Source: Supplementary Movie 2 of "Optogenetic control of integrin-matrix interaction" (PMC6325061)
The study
The authors put a plant light-switch protein pair outside human cells. PIF6 (a secretion-optimised fragment) is inserted in the β3 subunit of integrin αVβ3 ("OptoIntegrin"); its partner, phytochrome B (PhyB), is fixed to glass ("OptoMatrix"). In this pair, 660 nm red light turns PhyB into the form that binds PIF6, and 740 nm far-red light turns it back. They test what this does to the cells.

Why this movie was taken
It is one of three live films, each of a different cell line. By its number this one shows MCF7 human breast cancer cells stably expressing OptoIntegrin, seeded on OptoMatrix; the frames do not name the line. Cells were kept in 740 nm light before imaging, then filmed under 660 nm and later 740 nm. Single greyscale transmitted-light view, phase-contrast in appearance, no fluorescent marker. Labels give the light colour (top left) and time in min; the clock runs from 0 to 40 min over about 80 frames. Scale bar 50 µm. The red arrows are not explained in the text.

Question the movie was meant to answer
Do the shape of the cells and their contact with the glass change under each light colour, and if so how and how soon?

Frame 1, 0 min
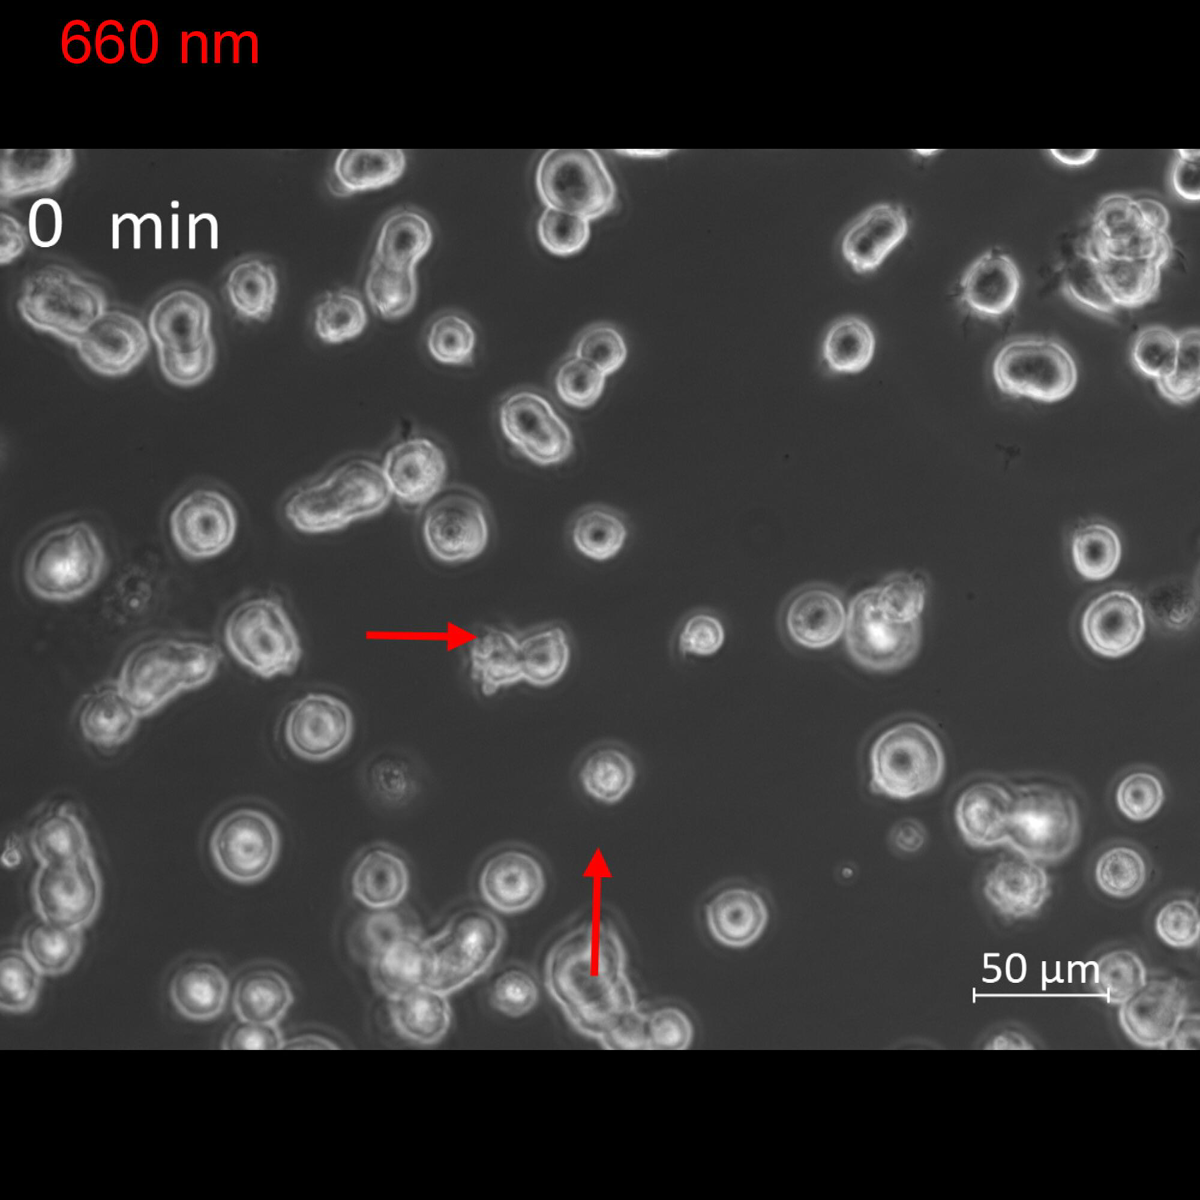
These are most likely MCF7 cells, breast cancer epithelial cells that normally grip a surface through integrins. αVβ3 binds matrix proteins outside the cell and couples through talin to actin inside, so engagement can both anchor the cell and drive spreading. Here the matrix is replaced by PhyB on glass, and PIF6 in β3 is the added handle. Red light should let PhyB hold the integrin and far-red should release it. The film tests whether that engineered bond is enough to change cell shape and contact with the glass, and how fast.

At the start of 660 nm the cells are mostly unspread: compact, rounded bodies about 15–25 µm across, with the phase halos of thick cells and no broad, thin lamella. This fits the preceding 740 nm, which should leave PhyB unable to bind, so most cells probably just rest on the glass or hold it weakly. The match is not perfect: a cell at upper right already has short, dark projections, so some grip exists before red light could have acted. Many cells sit singly, while others form pairs, clumps and small heaps, probably through cell–cell adhesion, incomplete dissociation or division. The arrowed pair has a ragged outer cell whose small projections could be blebs or early protrusions. The other arrow points to a nearly round single cell, a useful baseline. A few faint, granular bodies are probably dead cells or out of focus.

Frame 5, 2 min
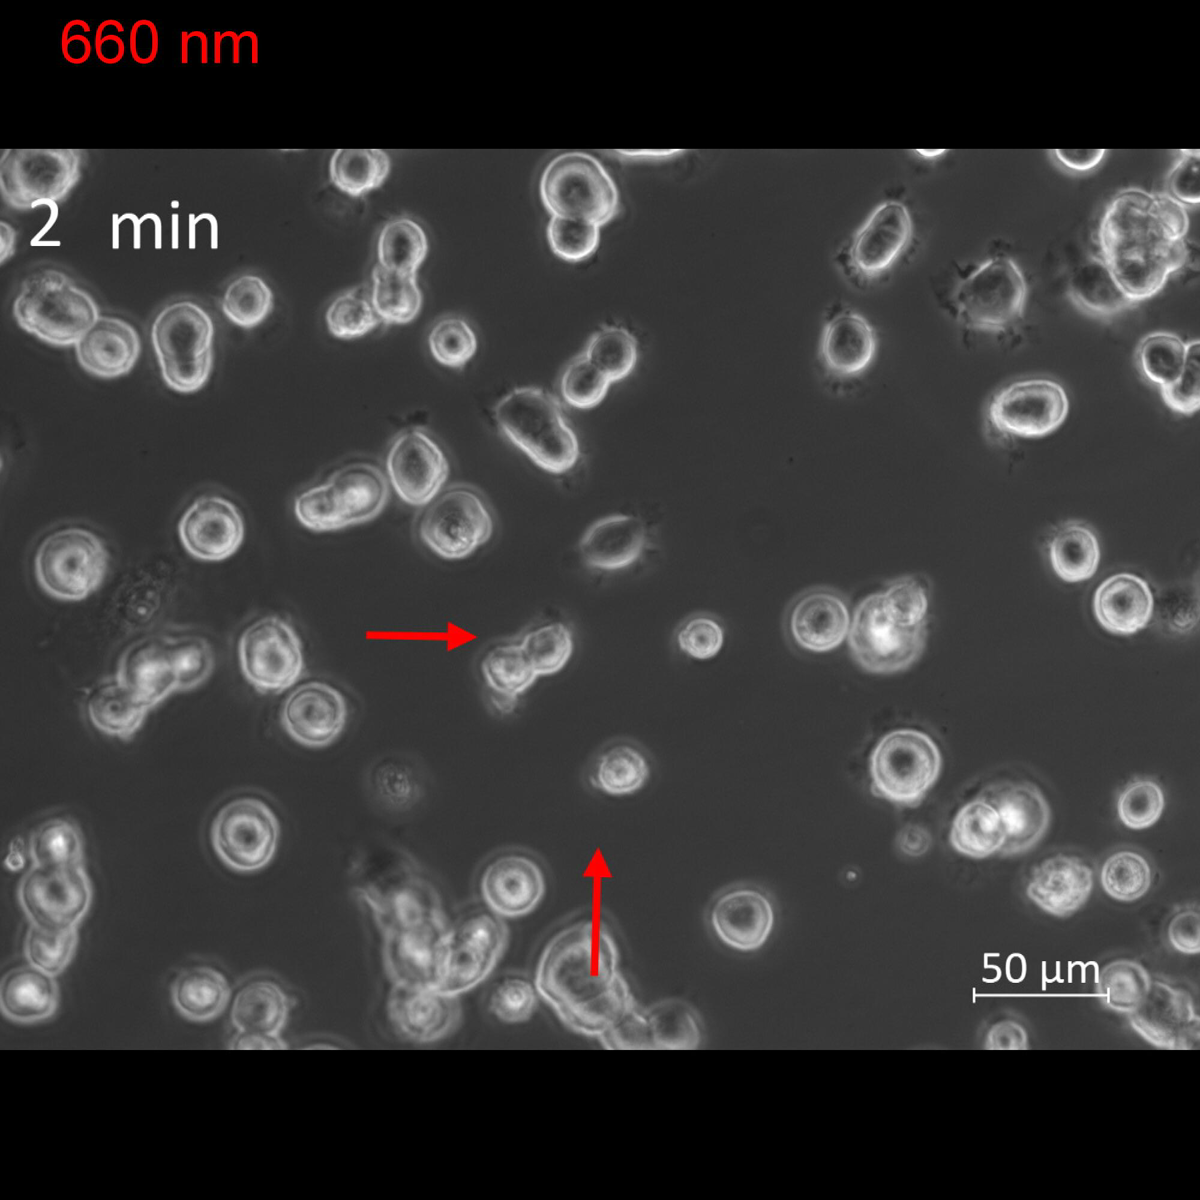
A minority of cells have begun to grip and spread within two minutes of red light. The single cell above and to the right of the arrowed pair goes from a round body to a flatter spindle with a weaker halo, mostly in the second minute. The elongated cell above it enlarges, and the upper-right cell turns angular and dimmer as its dark, ragged fringe widens. A round cell at the edge of the bottom clump goes furthest, losing its halo to a broad, dim body by about 1.5 min. The fringes are probably thin lamellipodia or filopodia.

PhyB photoswitching is fast, so the lag probably reflects bond formation, integrin clustering and actin assembly, perhaps through talin and Rac. Ordinary settling or native integrin adhesion could contribute; far-red reversal will help test this.

Most cells, including the arrowed single one, stay round, and several loose neighbours still shift or roll over one another. The arrowed pair still pivots, so it is not yet firmly held, but the inner cell has put out a faint, dark fringe on its far side, its first visible grip.

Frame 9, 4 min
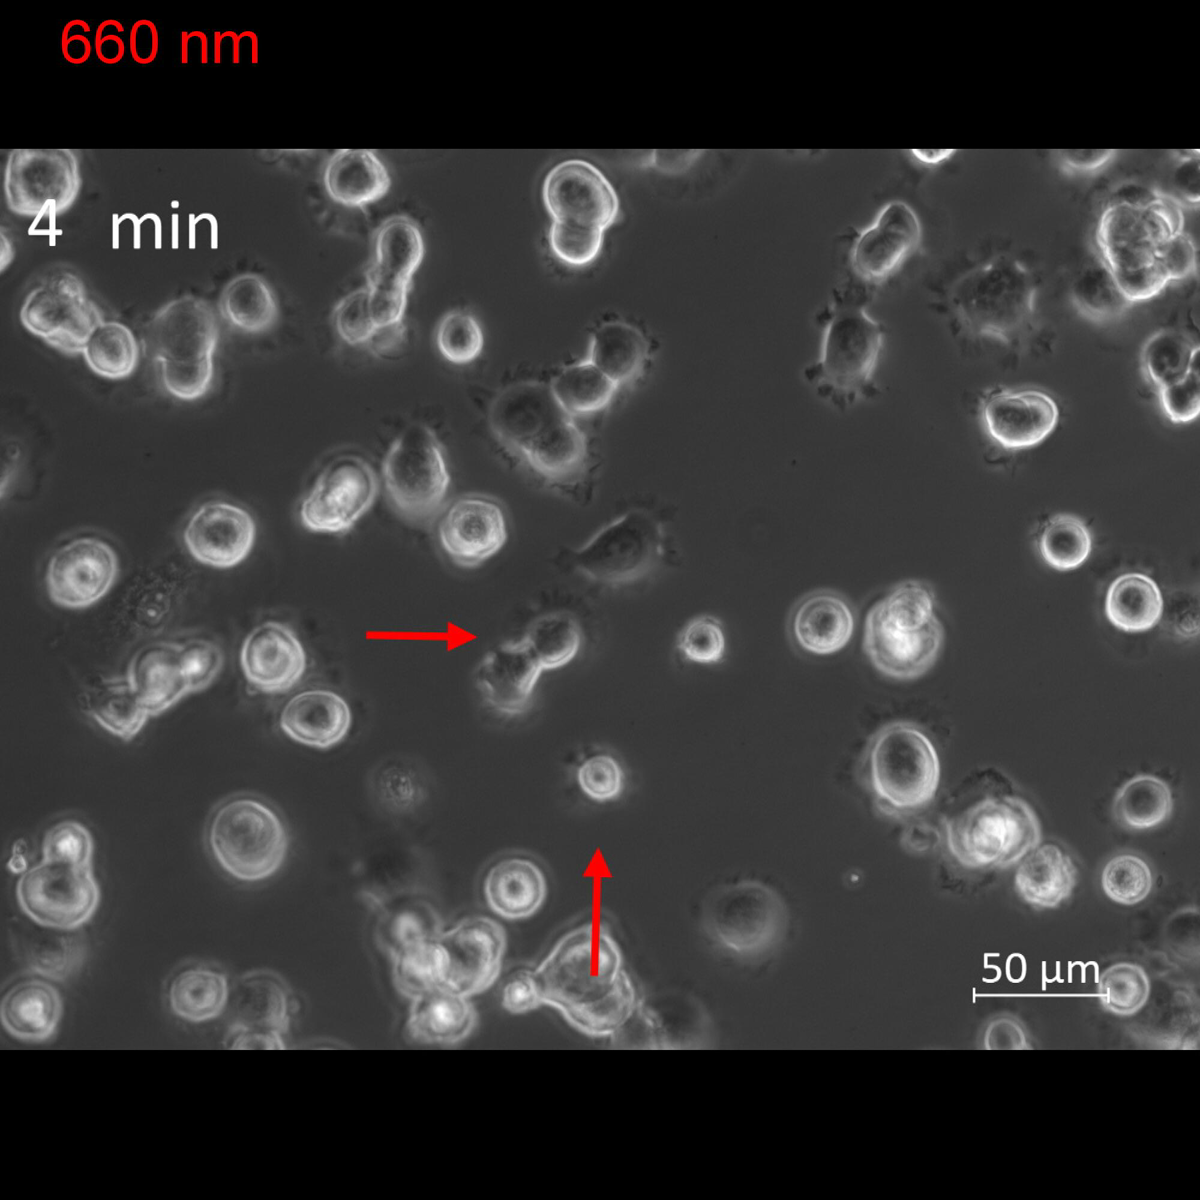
More cells now commit to spreading, and the order of steps is clearer: thin protrusions grip the glass first, then the thick body flattens. The large round cell right of centre extends a dark, ragged fringe over its upper side while its body, now oval, keeps a bright halo. The earlier spindle and the upper-right cell have gone further, with broader, dimmer bodies behind ragged edges. This sequence suits actin-driven lamellipodia or filopodia making new integrin contacts, which probably then pull the cortex down. The stepwise recruitment suggests that cells differ in OptoIntegrin level or initial contact with the glass.

In the arrowed pair both cells now hold the glass: the outer cell dims and gains an irregular margin from about 3 min, and its partner's fringe widens in front of a still thick body. A round cell near the bottom also broadens and loses its halo, with at most a faint fringe; flattening is likely, but a focus change is possible. The arrowed single cell still has a round body, about 17 µm across, yet short, dark projections appear beside it from about 3 min, so red light has already started its protrusions without yet flattening it.

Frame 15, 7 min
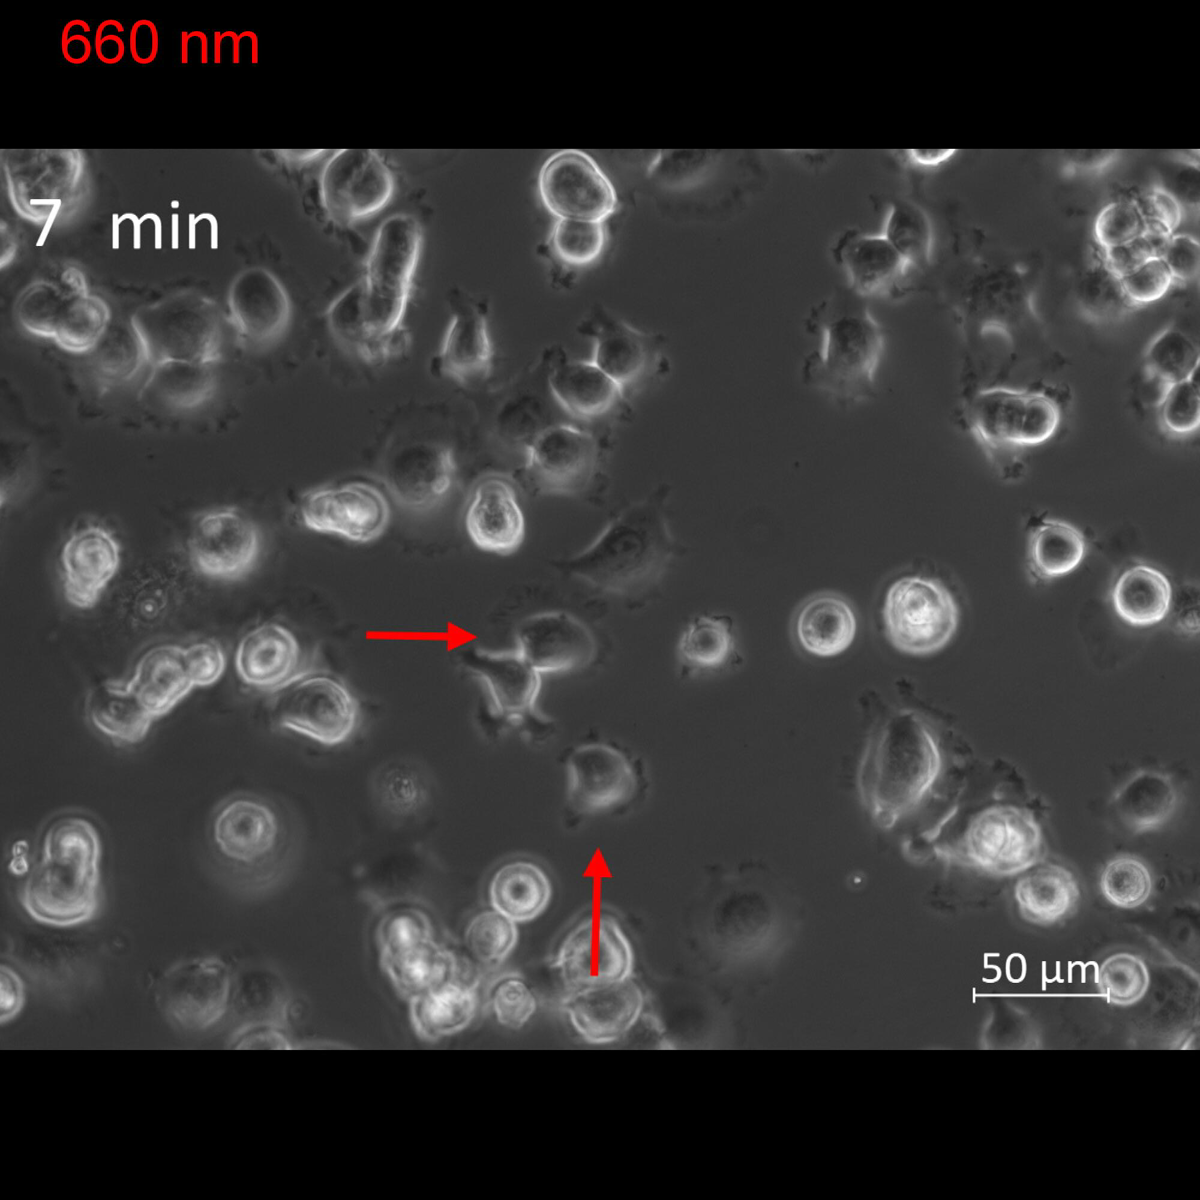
Adhesion is now spreading through much of the population, and some cells seem to pull on their new anchors. The arrowed single cell, still round at 5 min, flattens between about 6 and 7 min, from roughly 17 to 27 µm across, with a dark, ragged margin. Its delay followed by a quick change suggests that bonds build up until contacts can support actin-driven spreading. The arrowed pair's outer cell draws out pointed arms with concave edges between them, as expected if actomyosin tension acts between discrete grip points, while its partner broadens.

Other cells spread more evenly: one left of centre becomes a dim disc inside a wide fringe, and the upper-left group flattens behind a shared fringe with its cell borders still visible, so cell–cell adhesion probably persists. The cell near the bottom now shows a fringe too, which favours flattening over a focus change.

Several cells stay round, and one at far left turns lobed, perhaps by blebbing. Native adhesion remains possible until far-red tests reversal.

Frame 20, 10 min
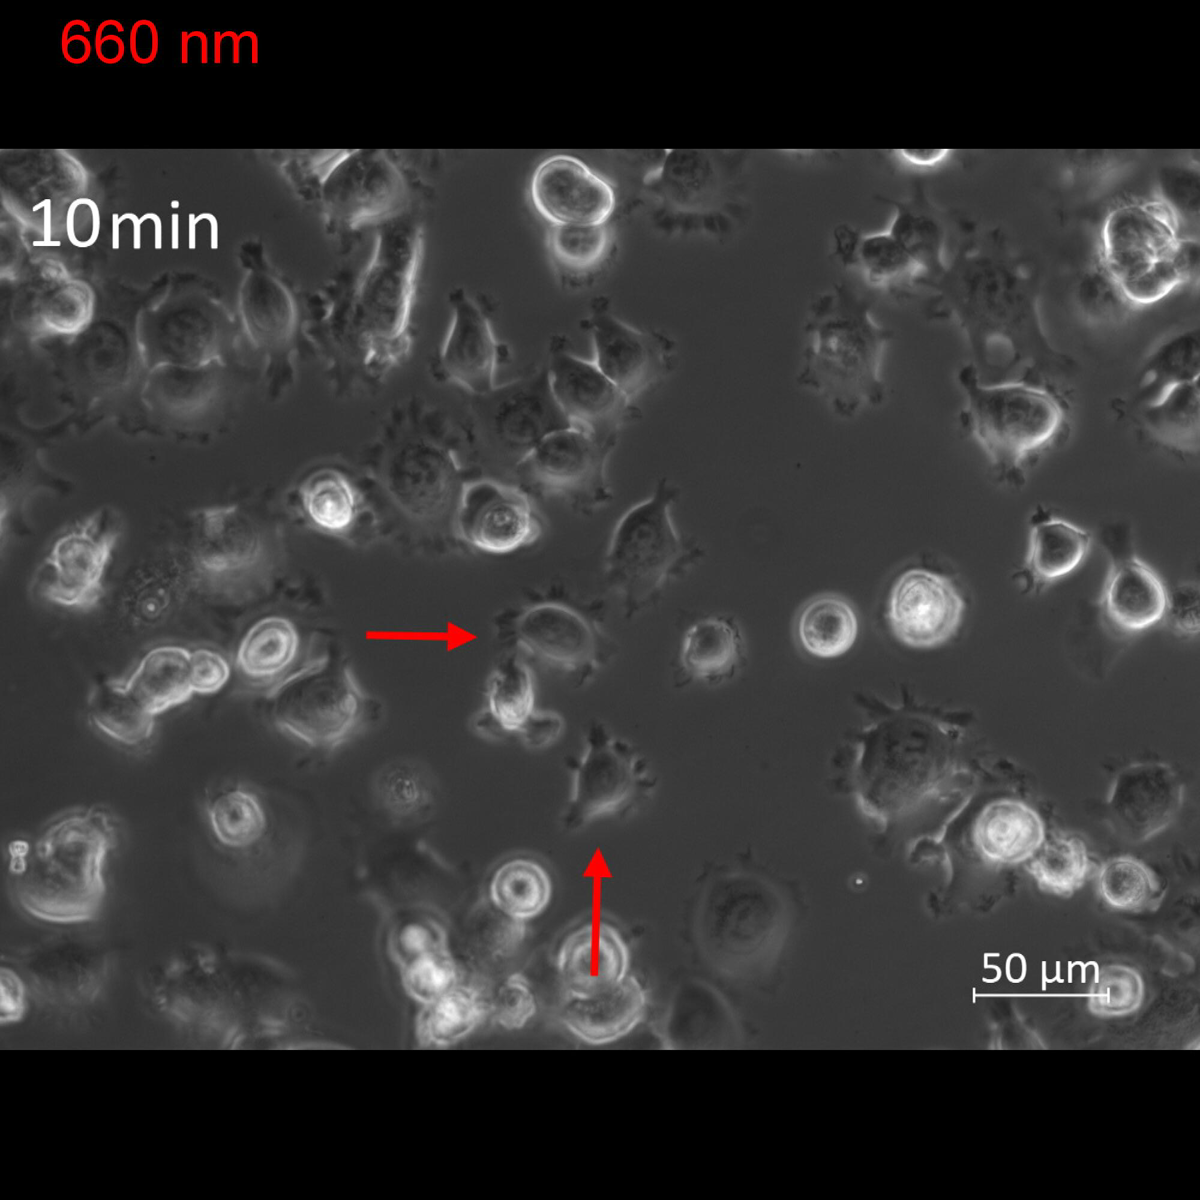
Most gripping cells are now flattening and pulling against their contacts, and some contacts fail. The large cell right of centre loses its halo mainly between 8 and 9 min, and its body sinks into a broad, dim sheet ringed by finger-like projections. Actin protrusion has probably set a ring of contacts through which the cortex is drawn down. The arrowed single cell becomes angular, with separate dark fingers, which suggests tension between discrete grip points.

The arrowed pair's outer cell does the reverse. Its arms withdraw around 9 min, and it shrinks to a bright, narrow body whose two lower arm ends stay beside it as rounded lobes, while its partner's fringe breaks into fingers. Contraction probably outpulled too few bonds and left the arm ends to round up, although blebbing or damage is possible. The spindle above it also withdraws its trailing tip and broadens, so spreading under red light includes local release.

Two round cells at right take on angular or teardrop shapes as they extend projections. Their neighbours nearer the centre stay round, so responses remain uneven, perhaps because OptoIntegrin levels differ.

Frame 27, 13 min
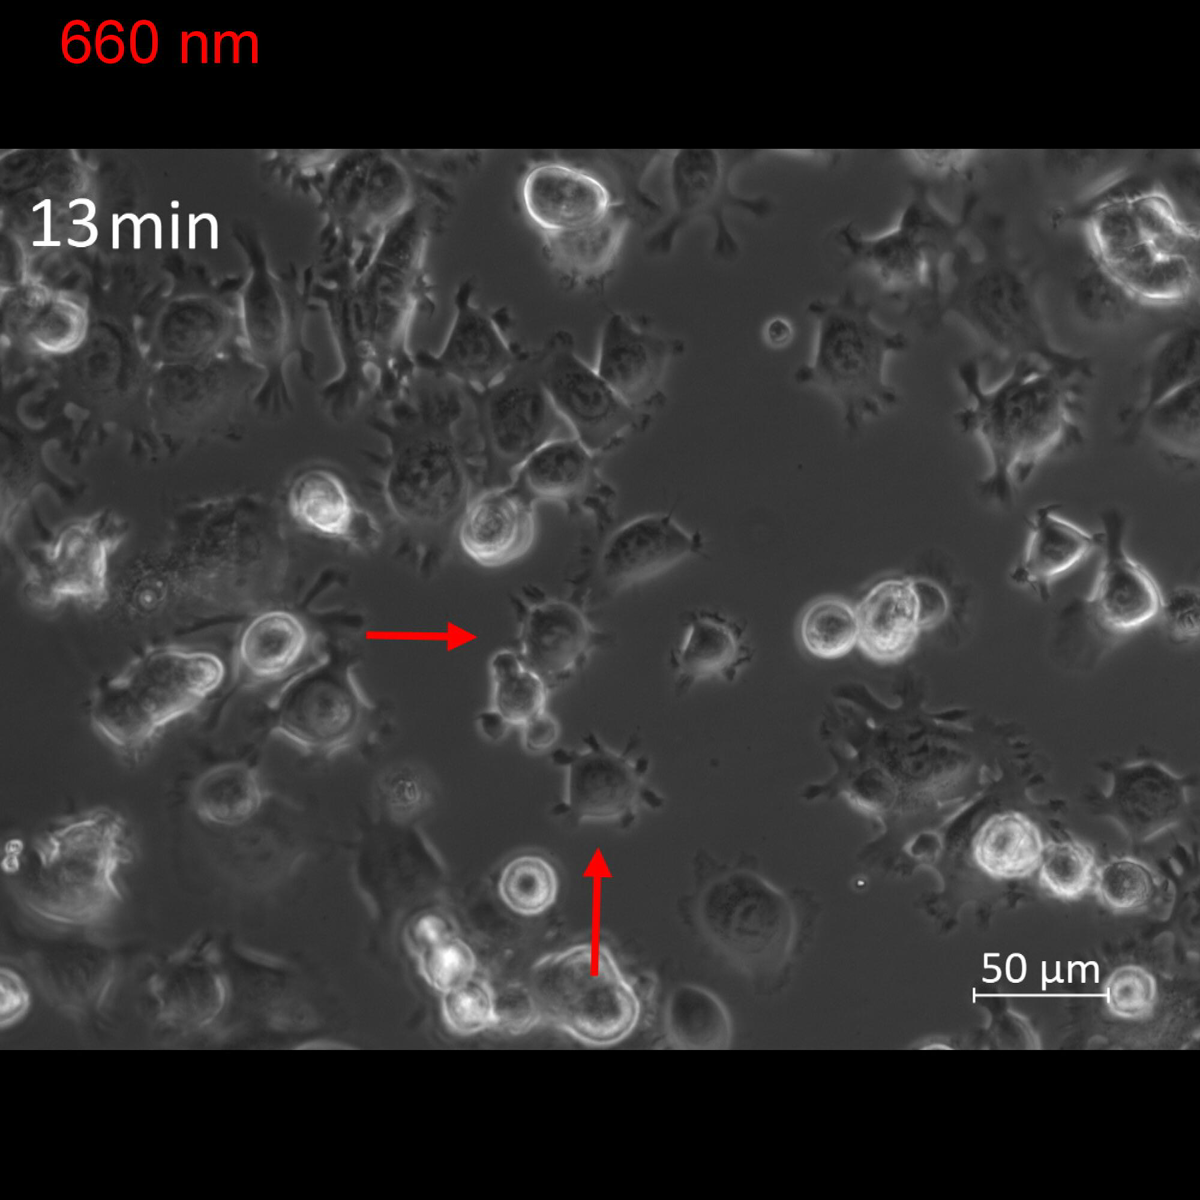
Gripping cells are now sorting their edges into separate holding points rather than simply enlarging. The arrowed single cell turns from angular into a many-sided body with short, club-ended arms, and the arrowed pair's partner pulls further in behind its fingers. Cortical tension has probably drawn in the margin between clustered bonds; some arms may be remnants of a retreating fringe rather than fresh protrusions. The bean-shaped body at upper right loses most of its halo after about 11 min and becomes a many-armed star, while the large cell right of centre extends longer, branching projections.

The spindle above the arrowed pair loses its upper point and becomes a half-moon anchored at its ends, so contacts still turn over under steady red light. The pair's outer cell keeps smooth, rounded lobes where its arms ended, more like rounded-up feet than fresh blebs.

Cells stacked on others reach the glass late. Beside the two round cells right of centre, a third, smaller cell emerges from behind the larger one at about 12–13 min, behind a fan of dark projections, so it is spreading while they do not. At lower left a small cell perched on a very flat one starts to flatten as it slides off. Access to PhyB may therefore limit when a cell responds.

